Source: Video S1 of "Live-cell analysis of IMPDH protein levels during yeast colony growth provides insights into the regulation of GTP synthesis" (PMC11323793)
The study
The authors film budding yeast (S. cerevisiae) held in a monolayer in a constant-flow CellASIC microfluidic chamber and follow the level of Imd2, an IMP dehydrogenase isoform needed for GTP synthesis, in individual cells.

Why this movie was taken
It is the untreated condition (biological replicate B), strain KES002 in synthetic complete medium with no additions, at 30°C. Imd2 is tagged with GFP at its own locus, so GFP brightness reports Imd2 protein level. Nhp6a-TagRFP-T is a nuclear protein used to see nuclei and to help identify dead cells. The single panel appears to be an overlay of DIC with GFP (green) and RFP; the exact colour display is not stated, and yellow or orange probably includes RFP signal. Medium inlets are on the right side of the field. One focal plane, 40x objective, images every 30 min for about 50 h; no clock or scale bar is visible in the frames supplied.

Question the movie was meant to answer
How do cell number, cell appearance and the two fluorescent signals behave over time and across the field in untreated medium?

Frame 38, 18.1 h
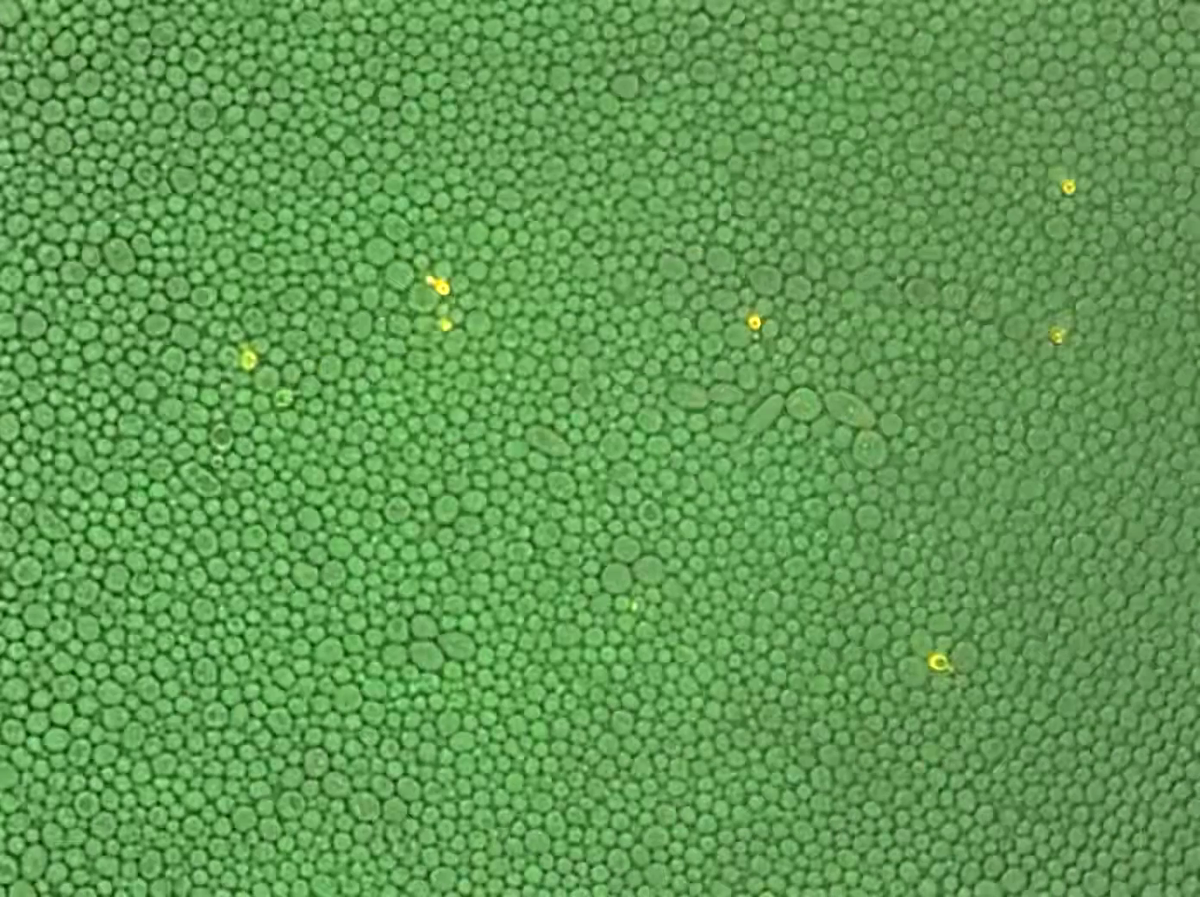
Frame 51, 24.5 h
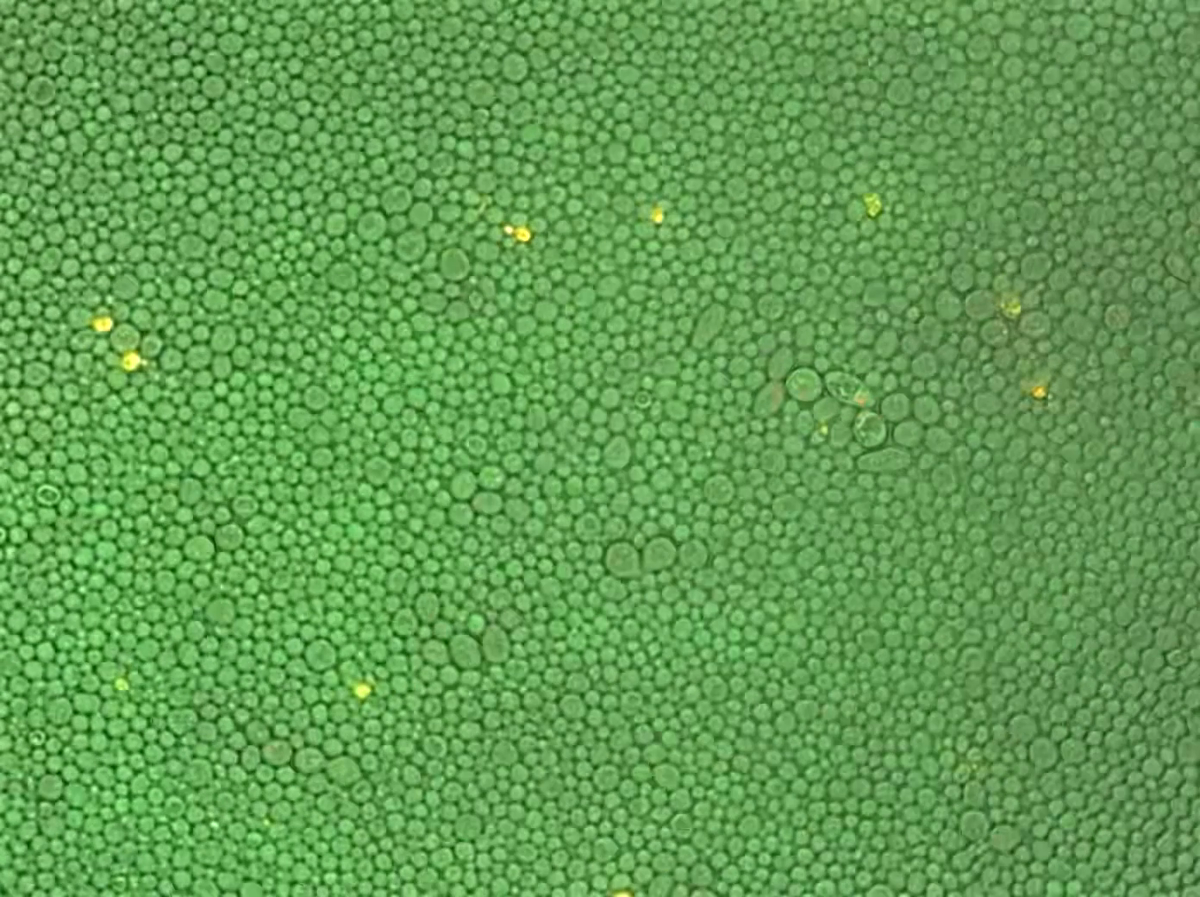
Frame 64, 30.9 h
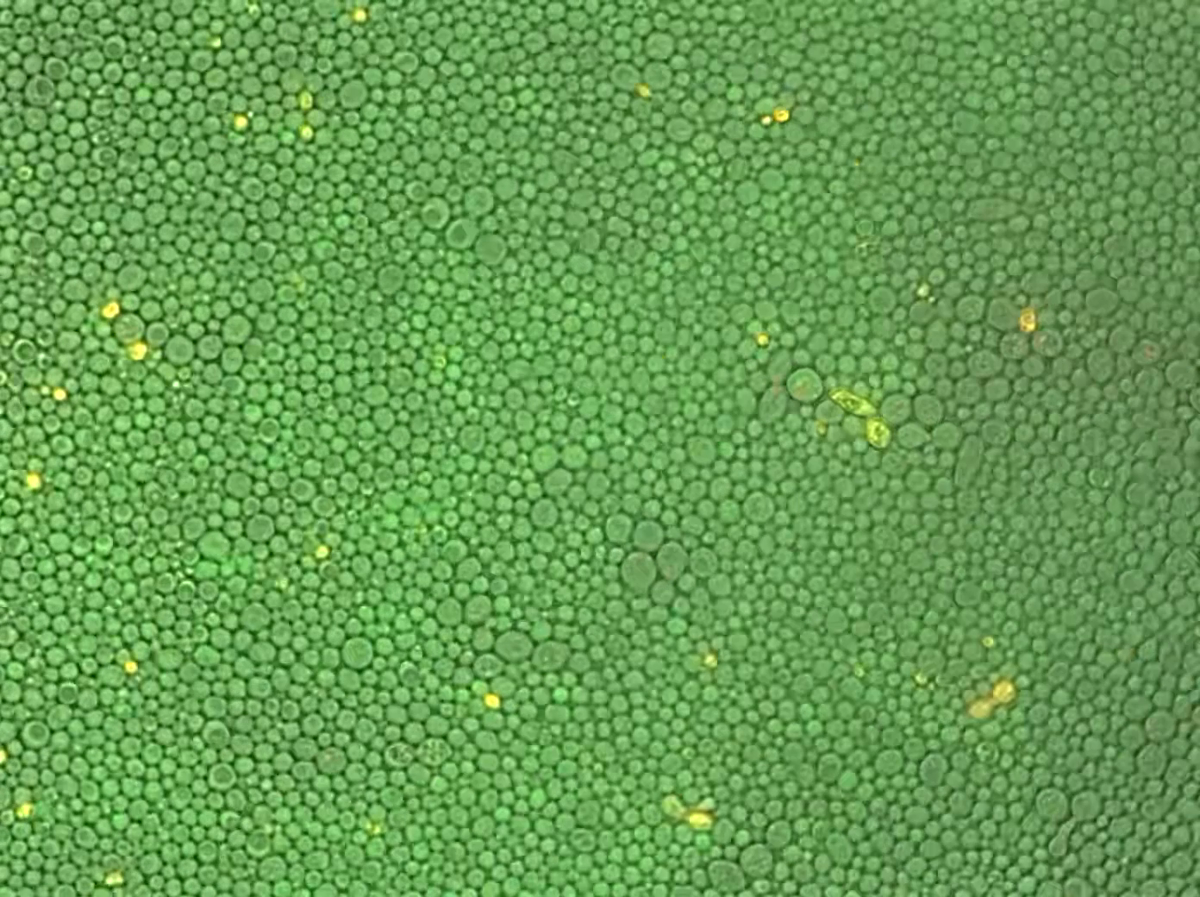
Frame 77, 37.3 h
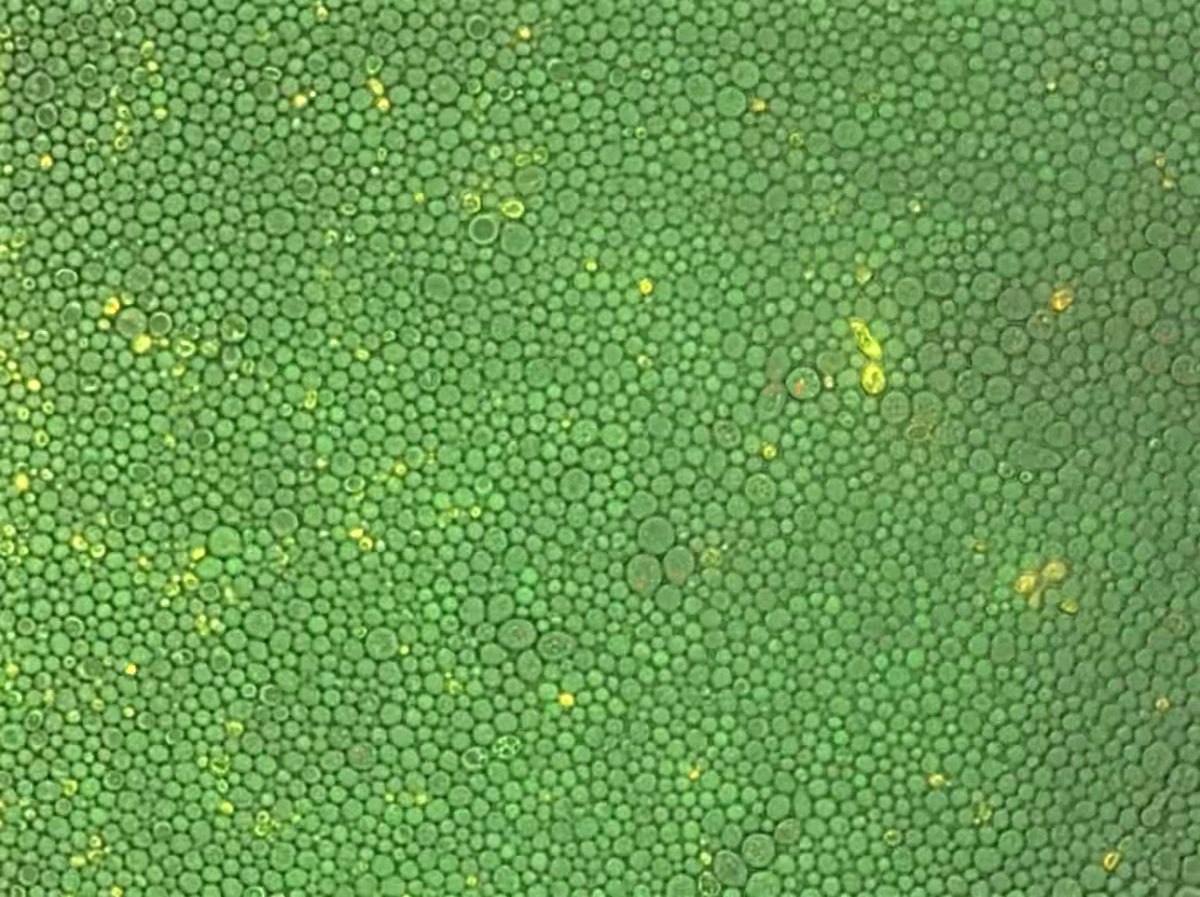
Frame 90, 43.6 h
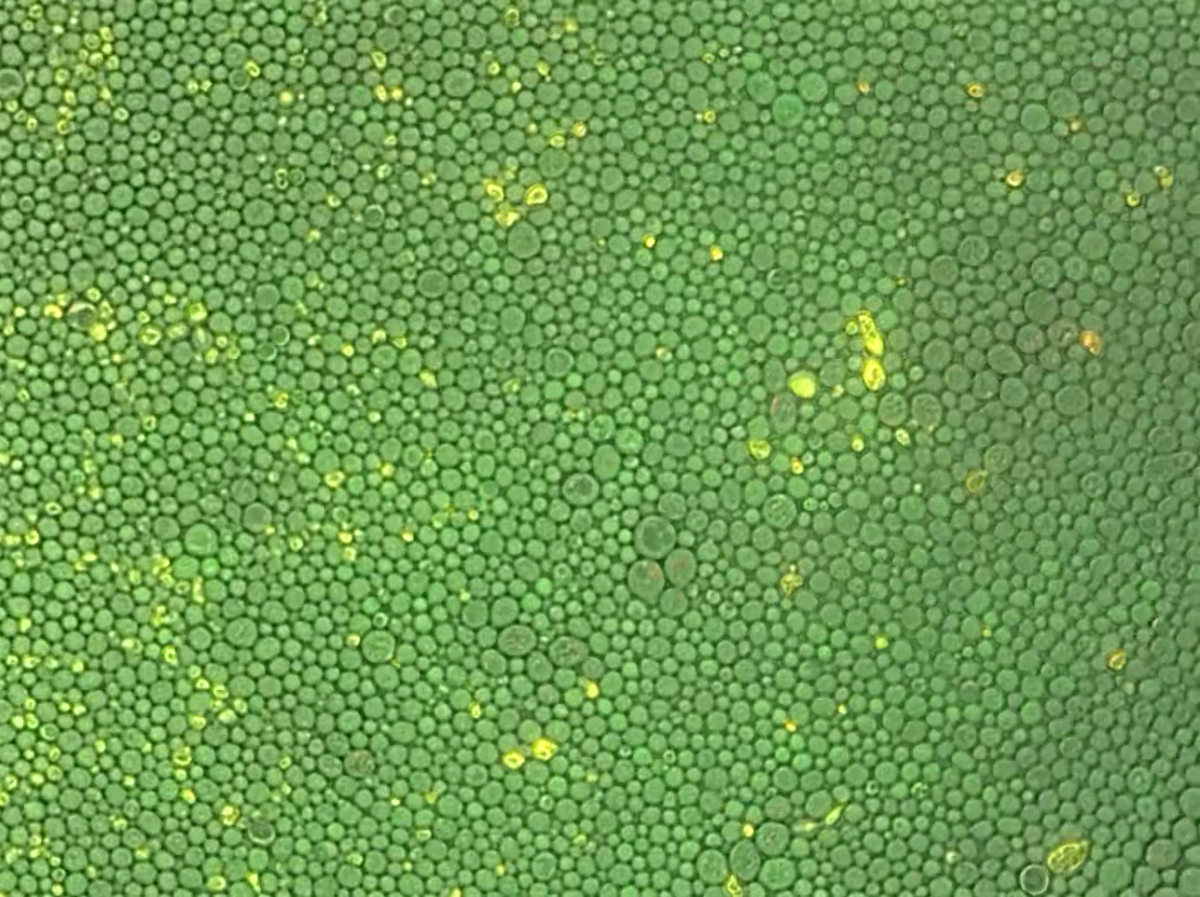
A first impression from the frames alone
Local Imd2-GFP-bright patches appear before death foci in the same places. Seen: by about 28.4-29.9 h a few small cells under a large round cell become distinctly brighter in Imd2-GFP. By 29.9-30.9 h a second oblique patch toward the inlets also looks brighter. From about 31.4-32.8 h pale-rimmed and then combined-signal cells appear next to the first patch and as an oblique chain within the second. They multiply through 36.8 h. The lead is about 2 h. Inference: Imd2 may rise locally where guanine nucleotides or general physiology fail before cells die, making Imd2-GFP an early marker of microscopic stress. Alternatives are out-of-focus cells in a second layer, a shared lineage, or chance overlap of two processes that are both commonest on the far side.

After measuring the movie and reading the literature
No proven early death signal in bright patches
In a crowded yeast layer two small groups of cells rich in a GTP-making enzyme do sit where other cells soon die, but both bright cells traced survived, both dying cells traced looked average beforehand, and across the field bright surroundings gave no consistent early warning, although a weak raised risk is not excluded.

The test that would settle this, separate raw GFP and RFP channels with a z-stack, cannot be run on the published overlay. What follows is measured from that overlay.

The first reader saw two small groups of cells with extra Imd2-GFP on the side of a crowded yeast layer farthest from the medium, then death in the same places, and suggested that Imd2 rises before cells die.

The bright cells exist. Under the large round cell, two cells exceed the 95th percentile of their column from about frame 58-61 onward. The second patch is weaker, and its greenest cell is visible by frame 56. Yellow cells, which the authors read as dead or dying, appear beside both from frames 61-66.

The step to early warning is not supported. Both bright cells I tracked (2 of 2) were still green and not red at frame 86, about 11 h later. Both dying cells I tracked (2 of 2) had ordinary green signal until green and red rose together. Pale specks and rims were already present at frames 57-61, so a clean two-hour lead is not established.

Nor is there a consistent rule. Across 76 death onsets, surroundings ranked 0.46-0.54 at two to five frames before onset, with 0.5 as chance; a small planted increase would have given 0.63. The 3 onsets in the reported region had bright surroundings, but already eight frames earlier; the other 73 did not. Replicate A (44 onsets) showed no lead; guanine-fed cells (27) showed a small rise in the last one to three frames.

Several results lean the other way. The brightest peaks died more often than matched peaks in 3 of 9 forward tests (6 of 50 in the strongest) and had more new deaths nearby in 3 of 9, though in none of the six tests at 11.8 h. The 24 isolated onsets ranked 0.67 at two frames. Maps of GFP against later deaths go both ways in this movie but are weakly positive in both others. Shared patchiness of nutrients or lineage could produce this; that cause is untested. The link is not weaker with guanine, which speaks against guanine shortage as the reason.

The paper already reports far-side death, double-bright cells and nutrient-linked Imd2 differences, without timing them against each other. The best reading is coincidence (about 45%) or weak shared patchiness (about 30%), not a demonstrated early marker (about 12%).

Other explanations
1. Imd2 rises as guanine supply or physiology fails and marks cells or neighbourhoods hours before death: about 12%. For: brightest peaks die more often at some times (6 of 50 v 0.013 expected fraction) and have more deaths nearby at frames 62-64. Against: own-cell percentile 0.54, 0.49, 0.46 at 3-5 frames over 76 onsets; tracked cells; the association is not weaker with guanine, which argues against a guanine-shortage cause.
2. Green rise as part of dying itself: about 8% as the main account of the patches, though real in dying cells. Own-cell percentile one frame before onset 0.72, 0.82, 0.87 in S1, S5, S2; in S5 0.66 and S2 0.75 at 3 frames, so a lead of about 1.5 h within the dying cell is possible there. Overlay cannot separate Imd2-GFP, autofluorescence, shrinkage and spillover. Against for patch 1: its bright cells did not die.
3. Second layer, focus or compression: about 5%. Patch-1 cells have single outlines from frame 65 but the right part is smeared at 61-64; no z-stack exists, so this test cannot be run.

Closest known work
PMC11323793 (opened, source): same cells; reports far-side death, double-bright cells and nutrient-linked Imd2-GFP differences; does not time GFP against death. PMC6624017 (opened, keyword passages) is the nearest other paper: yeast monolayers fed from one side, stable glucose gradients and spatial reporter landscapes; different reporters, and no death forecast in the passages read. PMC8780165 (not opened, search opening only): bulk purine starvation. Left as new: only a weak, inconsistent spatial association, not a finding. Searches gave no direct match.

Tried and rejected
Tests needed but not possible: separate raw channels and z-stacks are not available. Tests run: flow-tracked onsets with distance-matched controls in three movies; planted-signal check; forward fate of brightest peaks in S1 only; field maps with vertical-shift null and without the reported region. A first replicate run returned no output and was rerun over fewer frames. Limits: lossy overlay with blocky chroma; warped correlation 0.68-0.79 at several frames between 57 and 71; patch-2 yellow cell track lost near frame 69; onset detection caught only 3 onsets in the reported region up to frame 74, fewer than are visible; forward tracks not checked by eye one by one.

